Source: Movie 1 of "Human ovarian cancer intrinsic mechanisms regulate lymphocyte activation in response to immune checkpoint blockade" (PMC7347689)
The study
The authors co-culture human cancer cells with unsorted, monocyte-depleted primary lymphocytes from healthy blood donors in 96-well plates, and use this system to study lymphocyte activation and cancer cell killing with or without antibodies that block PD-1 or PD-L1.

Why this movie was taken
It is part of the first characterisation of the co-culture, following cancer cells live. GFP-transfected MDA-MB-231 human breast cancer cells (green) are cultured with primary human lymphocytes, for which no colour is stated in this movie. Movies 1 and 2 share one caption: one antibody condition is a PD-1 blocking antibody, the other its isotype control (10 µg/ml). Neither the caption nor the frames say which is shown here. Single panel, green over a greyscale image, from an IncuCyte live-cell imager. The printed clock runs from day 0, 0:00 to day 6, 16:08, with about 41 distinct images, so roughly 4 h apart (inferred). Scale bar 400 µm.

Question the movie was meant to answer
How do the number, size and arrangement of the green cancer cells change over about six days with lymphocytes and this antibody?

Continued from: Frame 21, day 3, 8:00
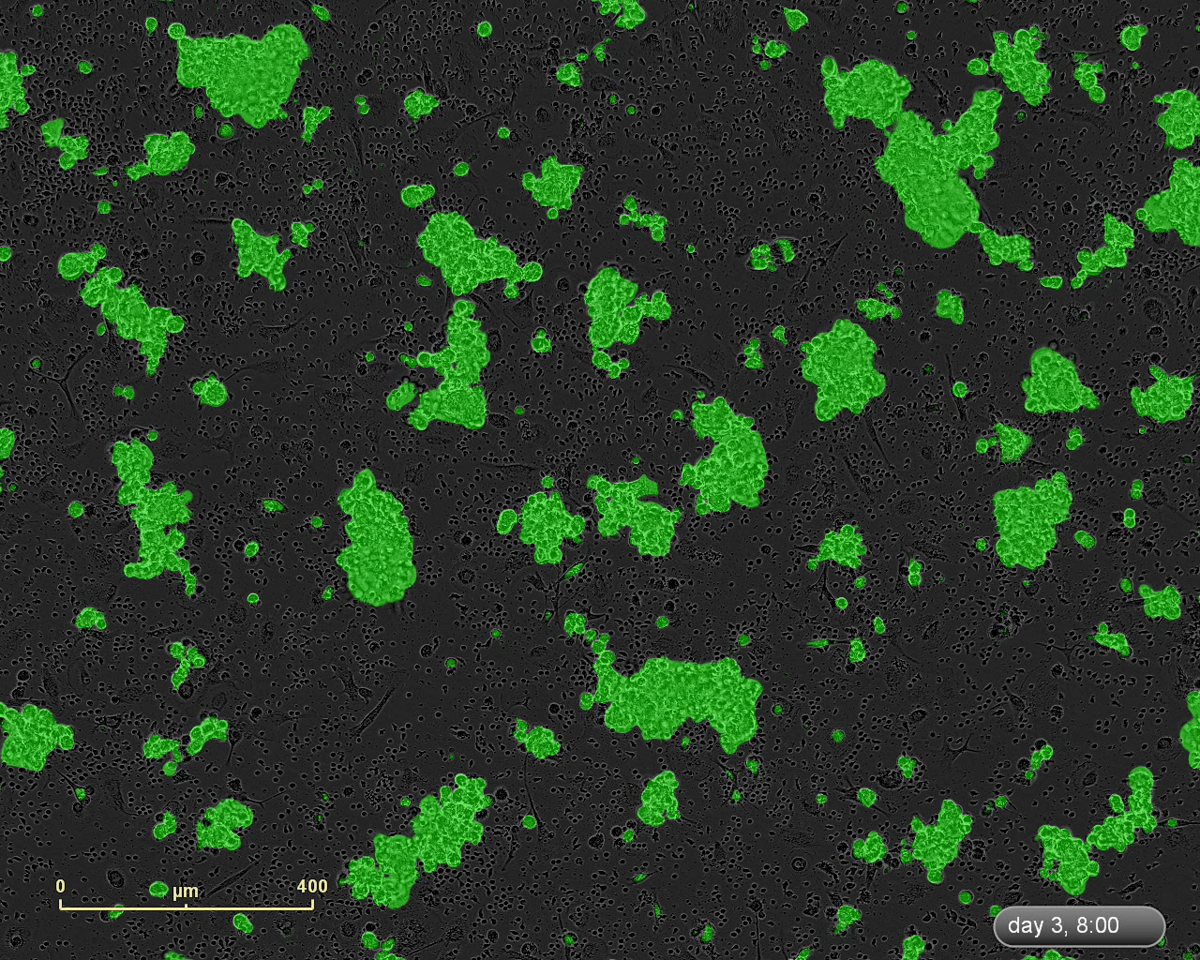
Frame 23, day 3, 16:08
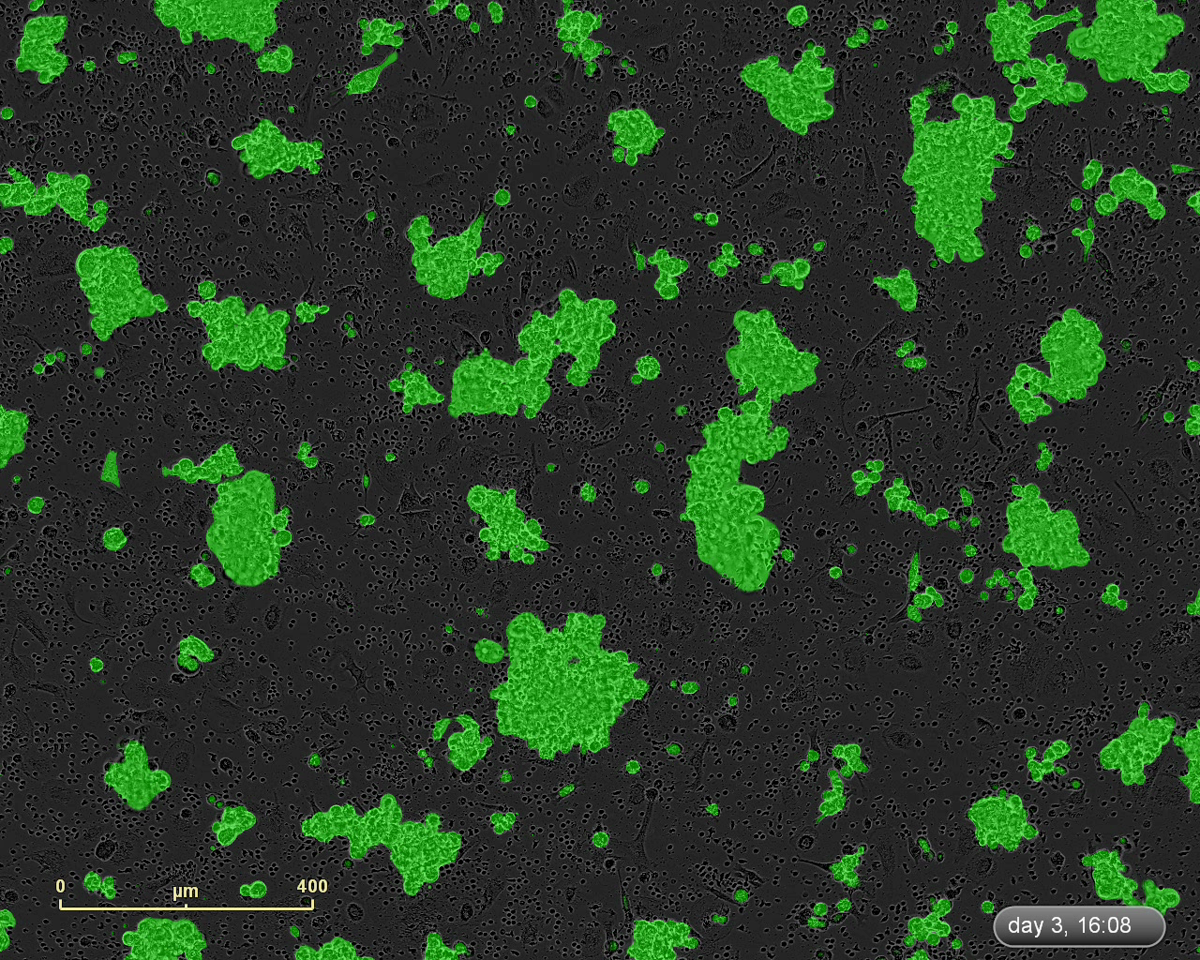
Aggregation continues, and the bar-shaped mass near the field centre shows fusion followed by rounding. If the match is right, it gains lobes on two sides within 4 h, then becomes a broad, nearly round body about 240 µm across, with a small gap that may be a remnant of incomplete closure. Nearby, two masses join into a bent body, which then meets a third through a narrow neck, making a chain about 450 µm long. Cell-cell adhesion and cortical tension remain the likely drivers. Contact does not always last: the upper-right chain I described at 8:00 comes apart at its neck within 4 h, so that join was probably only a weak contact.

One spot hints at local tumour-cell death. In the notch of that upper-right mass, faint, blurred GFP lies within dark granular material at 12:01 and again at 16:08, where none was seen at 8:00. A phagocyte taking up a dying tumour cell would look like this, though the frames cannot identify the cell. Some unlabelled spread cells nearby are now broad and granular rather than spindle-shaped, as macrophages or flattened tumour cells can be.

GFP-positive area rises by about 6%, so any such loss is outweighed. Lymphocytes remain mostly dispersed, and effective clearance is still not evident.

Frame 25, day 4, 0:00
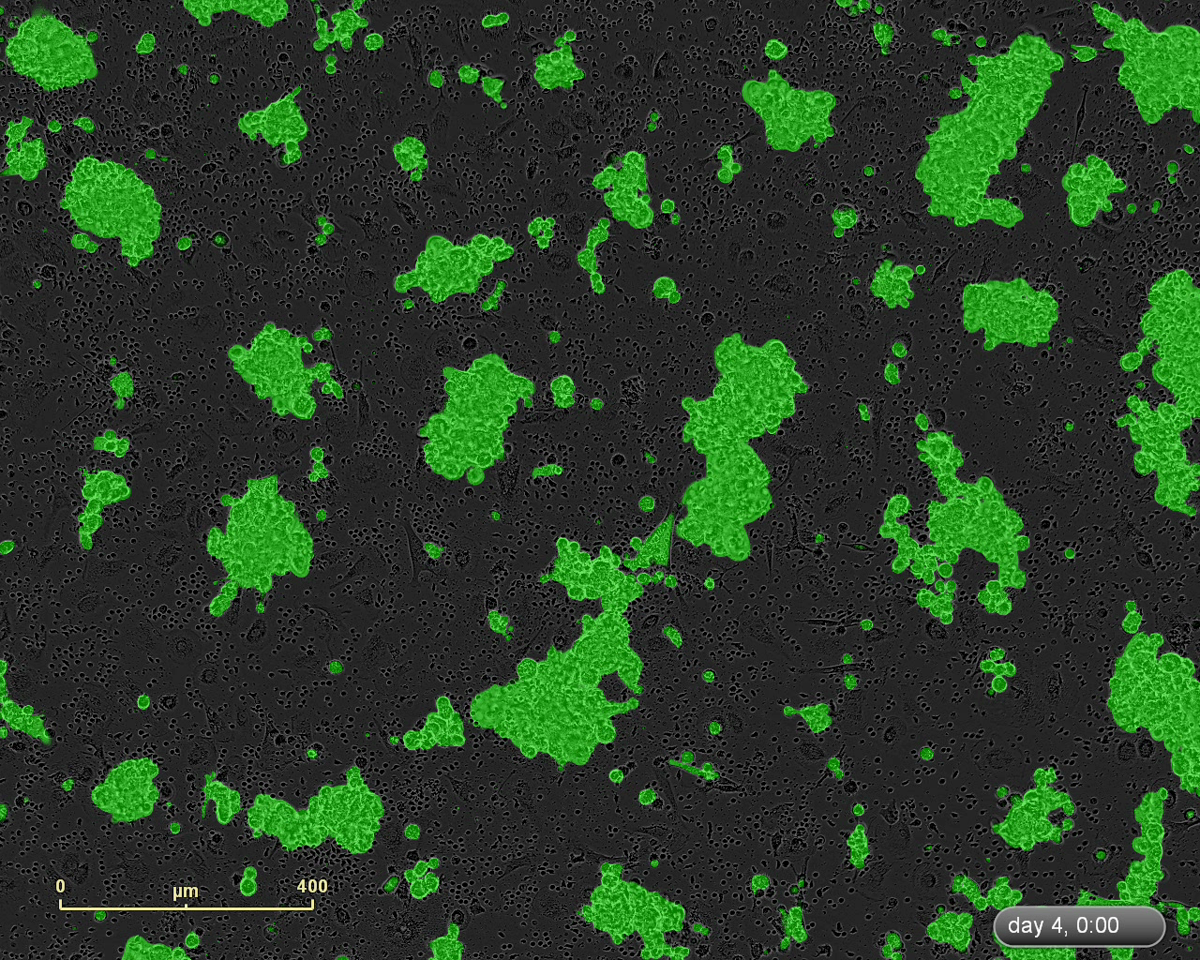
The tumour cells are still tightening older joins while making new ones. The two-part body above the field centre shows this best: if the match is right, it straightens into a bar about 270 µm long within 4 h, then shortens to a broad oval about 200 µm long. The three-part chain beside it similarly loses its upper neck and shortens from over 400 to about 350 µm, so cohesion and cortical tension probably keep acting after contact.

The rounded central mass reverses course, becoming elongated and lobed, then joining a group above it around an open gap. Rounding therefore does not make an aggregate a finished spheroid. To its right, another mass seems to gather small neighbouring groups into branching arms, probably feeding on loose clumps, although one small cluster detaches from a compact mass nearby.

GFP-positive area is similar or slightly higher, but masses entering at the edge may explain this. Lymphocytes remain mostly dispersed, with no evident net tumour clearance.

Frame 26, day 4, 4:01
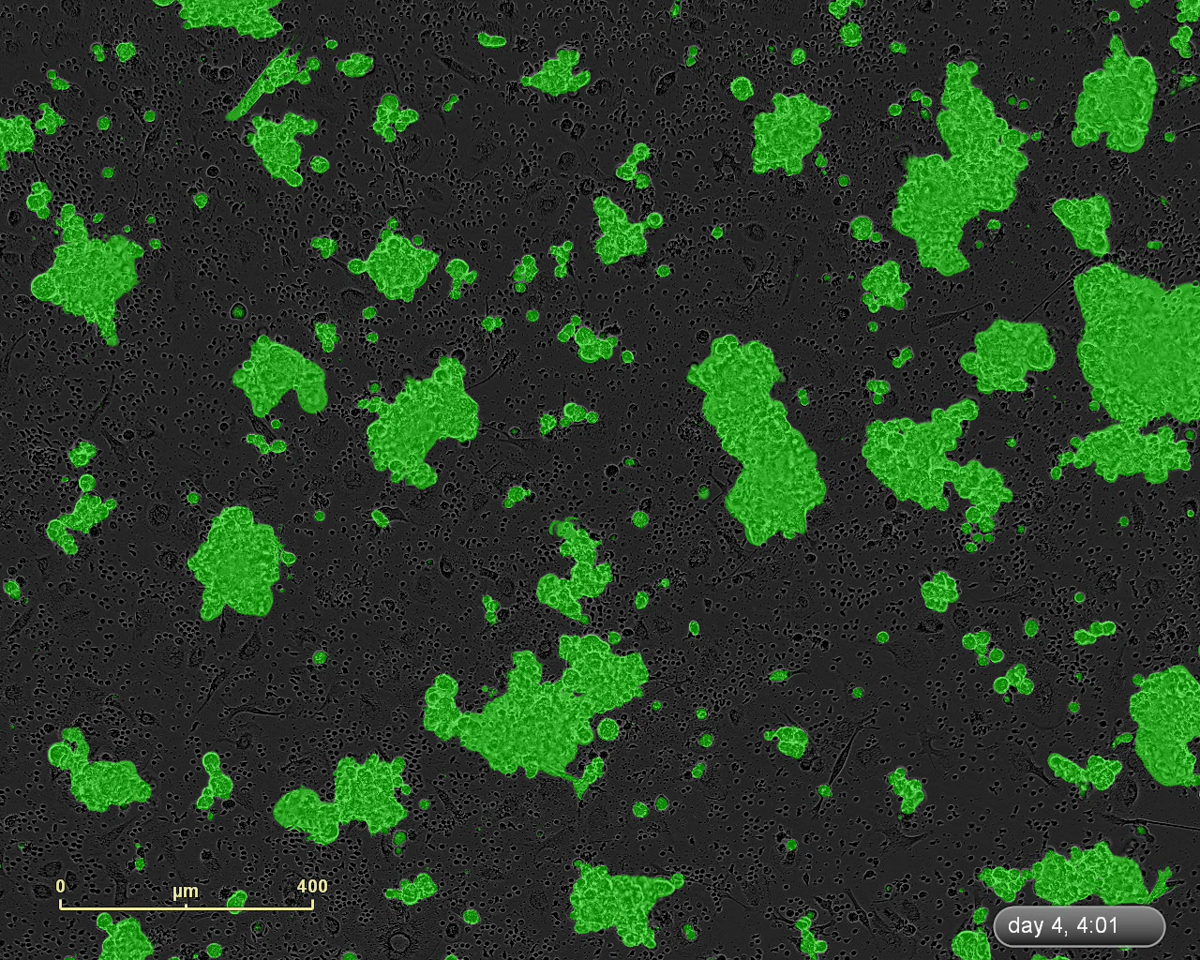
The tumour cells strengthen some joins and lose others, so contact alone does not commit clumps to fusing. The long chain right of the field centre keeps its length at about 340 µm, but its remaining neck broadens into a continuous column, as expected if cells rearrange across the boundary under adhesion and cortical tension. The branched mass to its right probably draws its loose arms into a denser body with two stout projections, although single cells still trail from one.

If the match is right, the central mass loses the group above it, closes its gap and gains a lobe on its left, probably the small cluster that lay beside it. The join I described at 0:00 was therefore probably only a weak contact.

A broad mass now fills much of the right edge, while one at the upper-left corner is no longer recognisable. Movement across the field edges could explain both, so neither measures growth or killing. Lymphocytes remain mostly dispersed, with no evident net clearance.

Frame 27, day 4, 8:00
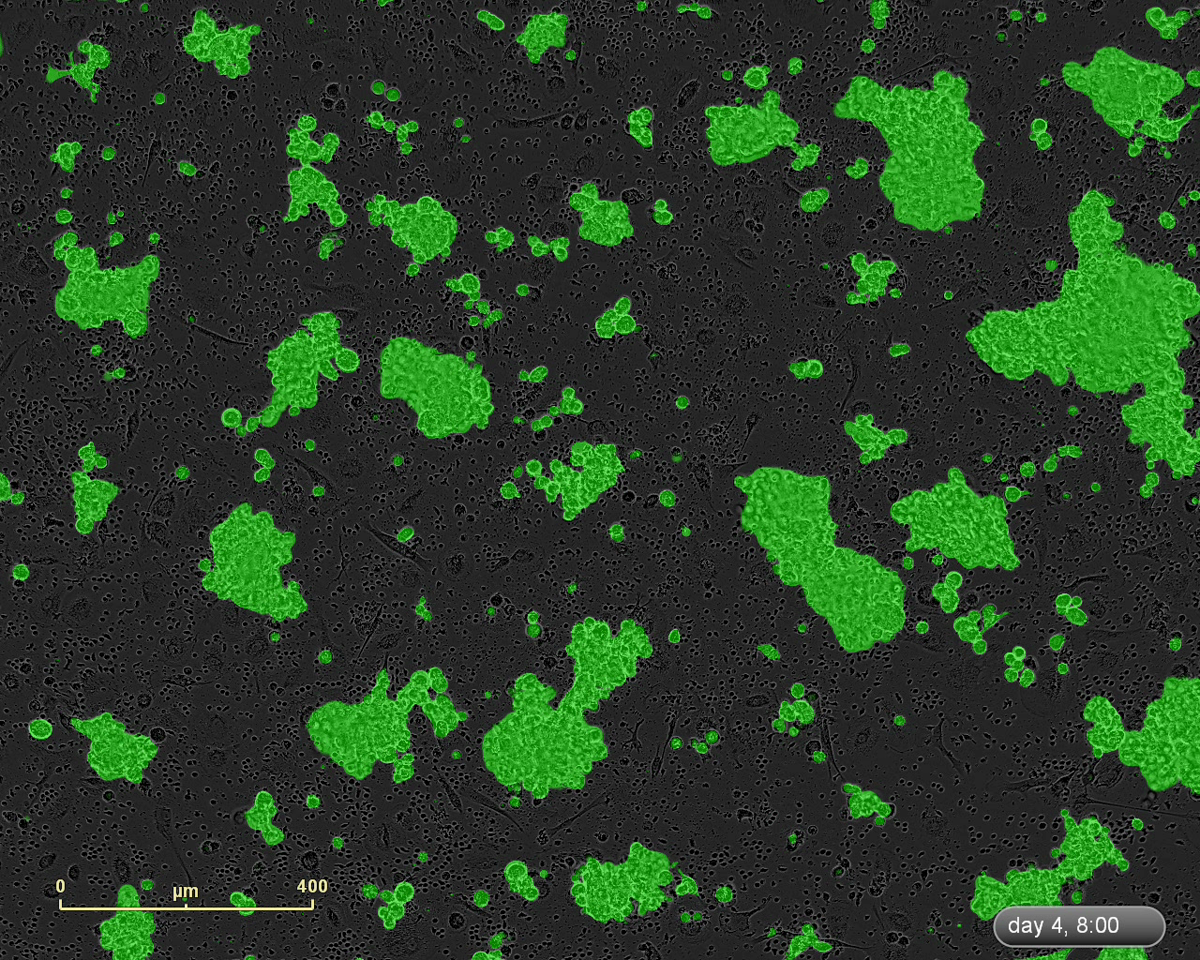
The tumour cells are building their largest assembly yet. The mass at the right edge now has three broad arms and spans at least about 450 by 360 µm. It has probably joined the compact mass to its left, the smaller one above and, more firmly, the one below, since all three are gone as separate bodies.

Elsewhere, older aggregates tighten: the two-lobed mass near the top shortens from about 340 to 300 µm, and the branched mass beside the long chain draws in its arms. Cohesion and cortical tension probably drive both. The long chain moves about 200 µm while the field itself barely shifts, yet keeps a distinct waist, so the neck closure I described at 4:01 has stalled.

The central mass loses its left lobe, and small clumps now hang from its left neighbour, perhaps the same cells. That would mean weakly attached clumps can change partners.

GFP-positive area shows no clear loss and lymphocytes remain mostly dispersed, so fewer separate bodies probably reflects merging, not clearance.

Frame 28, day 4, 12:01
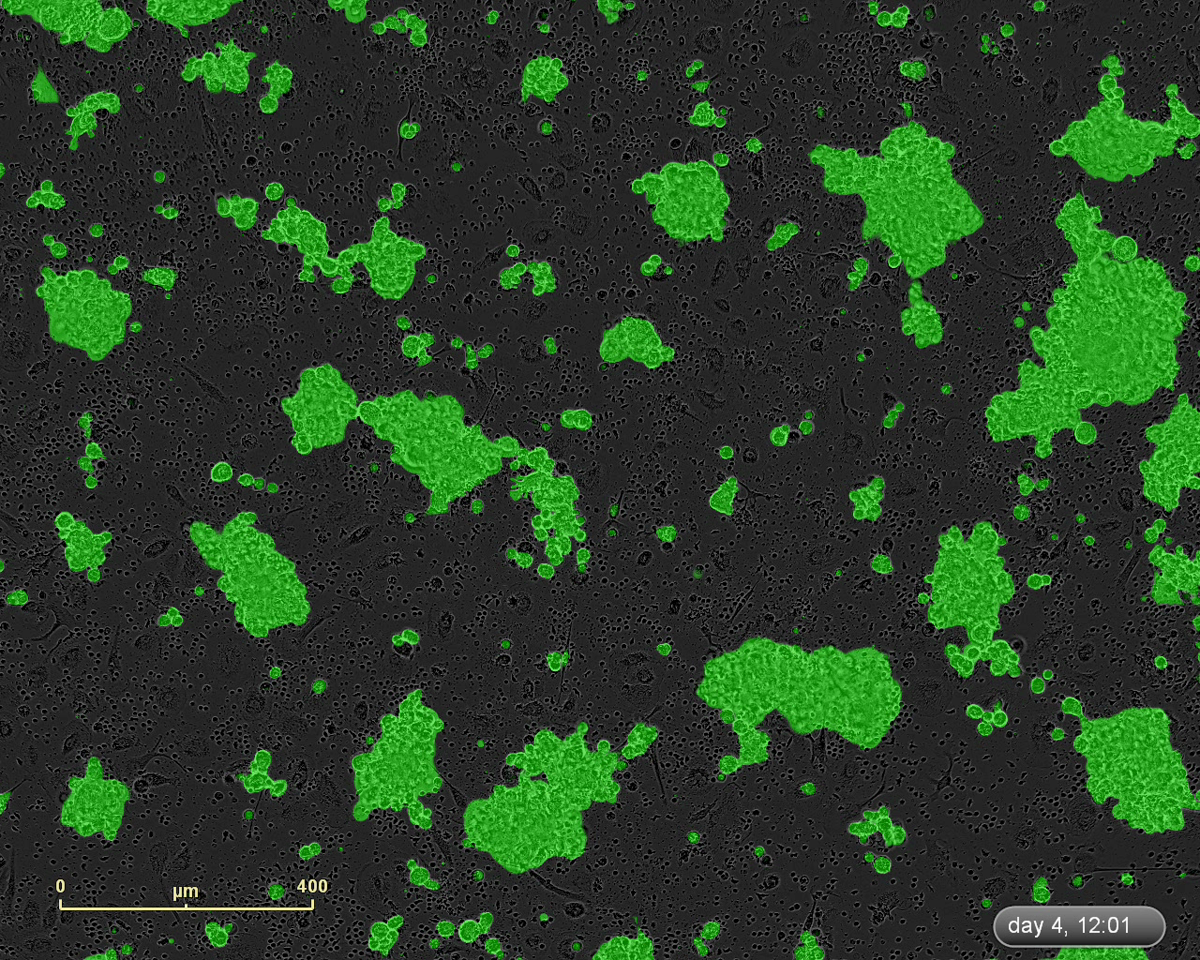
The tumour cells are tightening several recent joins, while the largest assembly appears to lose one. In the lower centre, the narrow neck between the rounded mass and its upper group becomes a broad contact around a small gap. The long chain turns, moves about 140 µm relative to the cells spread on the plastic, and becomes a bar about 320 µm long with only a shallow notch, so the neck closure that had stalled at 8:00 resumes. Both changes fit cells rearranging across the boundary under adhesion and cortical tension.

The right-hand assembly draws in its left arm and is now about 410 by 310 µm. Its lower arm is gone, and a separate mass lies just below, probably that arm, so my reading of this join as firmer was wrong.

Left of centre, two masses and a loose group now meet through thin contacts that may not last. GFP-positive area shows no clear loss and lymphocytes remain mostly dispersed, so net clearance is still not evident.

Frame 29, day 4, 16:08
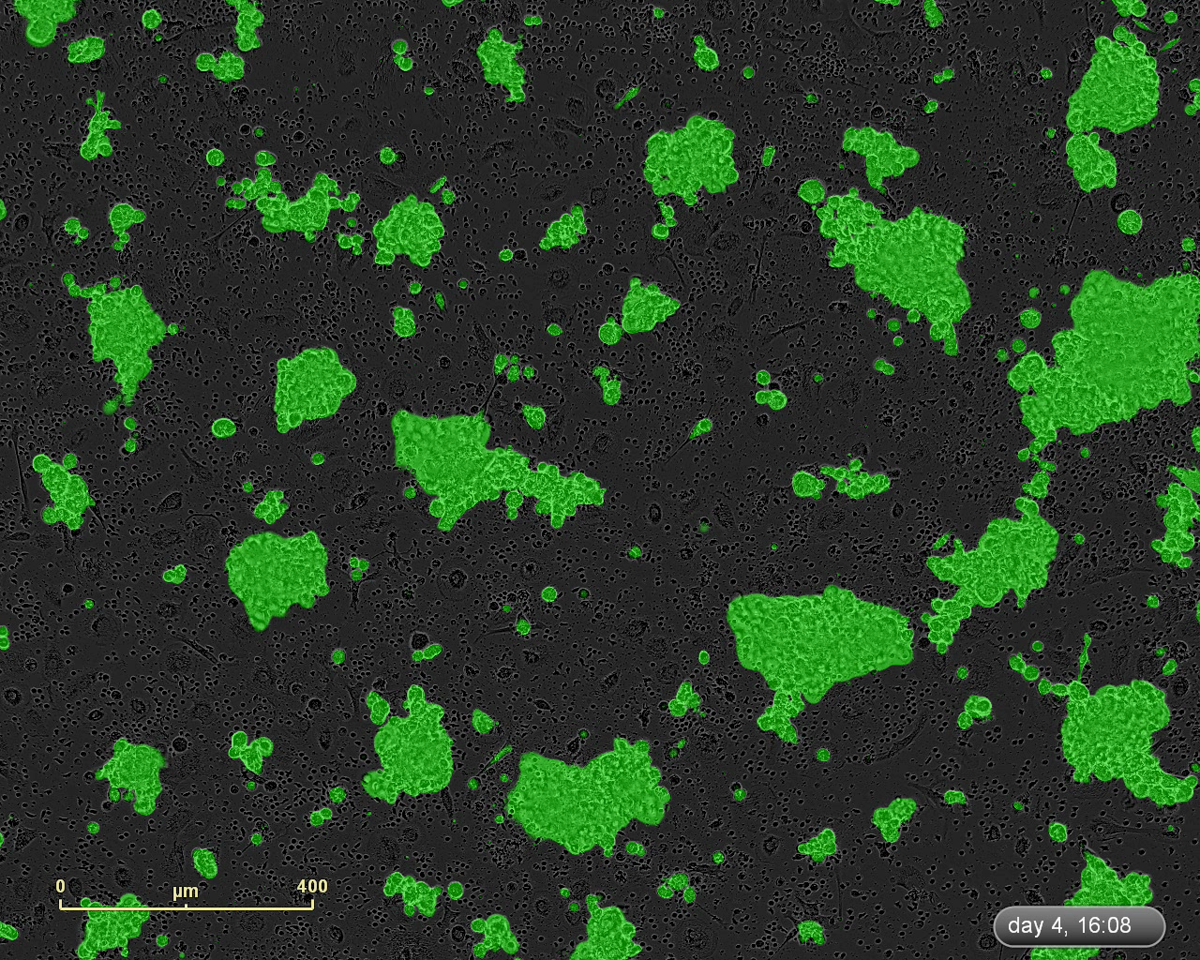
The tumour cells are closing two of their recent joins, while a weaker one gives way. If the matches are right, the bar right of the field centre loses its notch and shortens from about 320 to 290 µm, and the lower-central pair closes its internal gap to become one body about 250 µm across. Both fit continued rearrangement across a broad contact under adhesion and cortical tension.

Left of centre, the thin contact between the two masses is lost, as I suspected it might be, yet the loose group on the other side draws into a denser arm. Contact breadth probably helps decide which joins survive.

A broken string of small clumps now lies between the right-hand assembly and the mass below it, a possible bridge but not yet fusion. The assembly reaches the field edge, so its size is no longer comparable.

GFP-positive area is similar or slightly lower, which edge crossings could explain. Lymphocytes remain mostly dispersed, with no evident net clearance.

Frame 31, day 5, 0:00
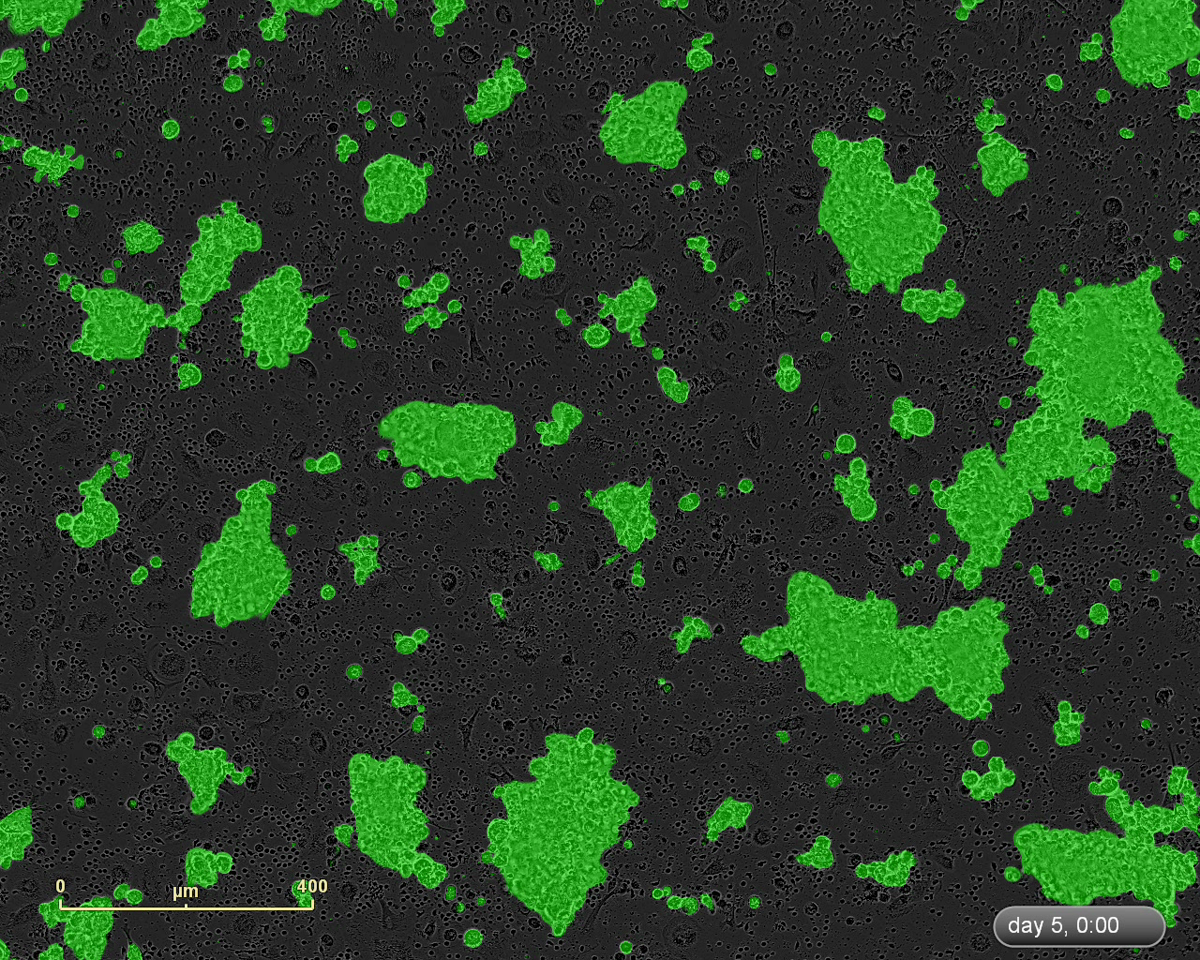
The tumour cells turn two near-contacts into continuous assemblies. The broken string below the right-hand assembly was probably a real precursor: within 4 h two lobes meet in series through narrow contacts, and by the end these have broadened into a chain about 570 µm long. Nearby, a separate mass seems to travel about 200 µm in the last 4 h and dock onto the bar, making a body about 420 µm across. That is fast for collective crawling, so a weakly held, drifting mass is more likely. The lower-central body also enlarges, perhaps by taking in the mass beneath it, though that mass could have left the field.

The arm left of centre that I saw densifying at 16:08 has detached, so compaction within a lobe does not secure its join. The docked mass also appears to have shed its tail.

These gains look like redistribution rather than proliferation. Lymphocytes remain mostly dispersed, with no evident net clearance.

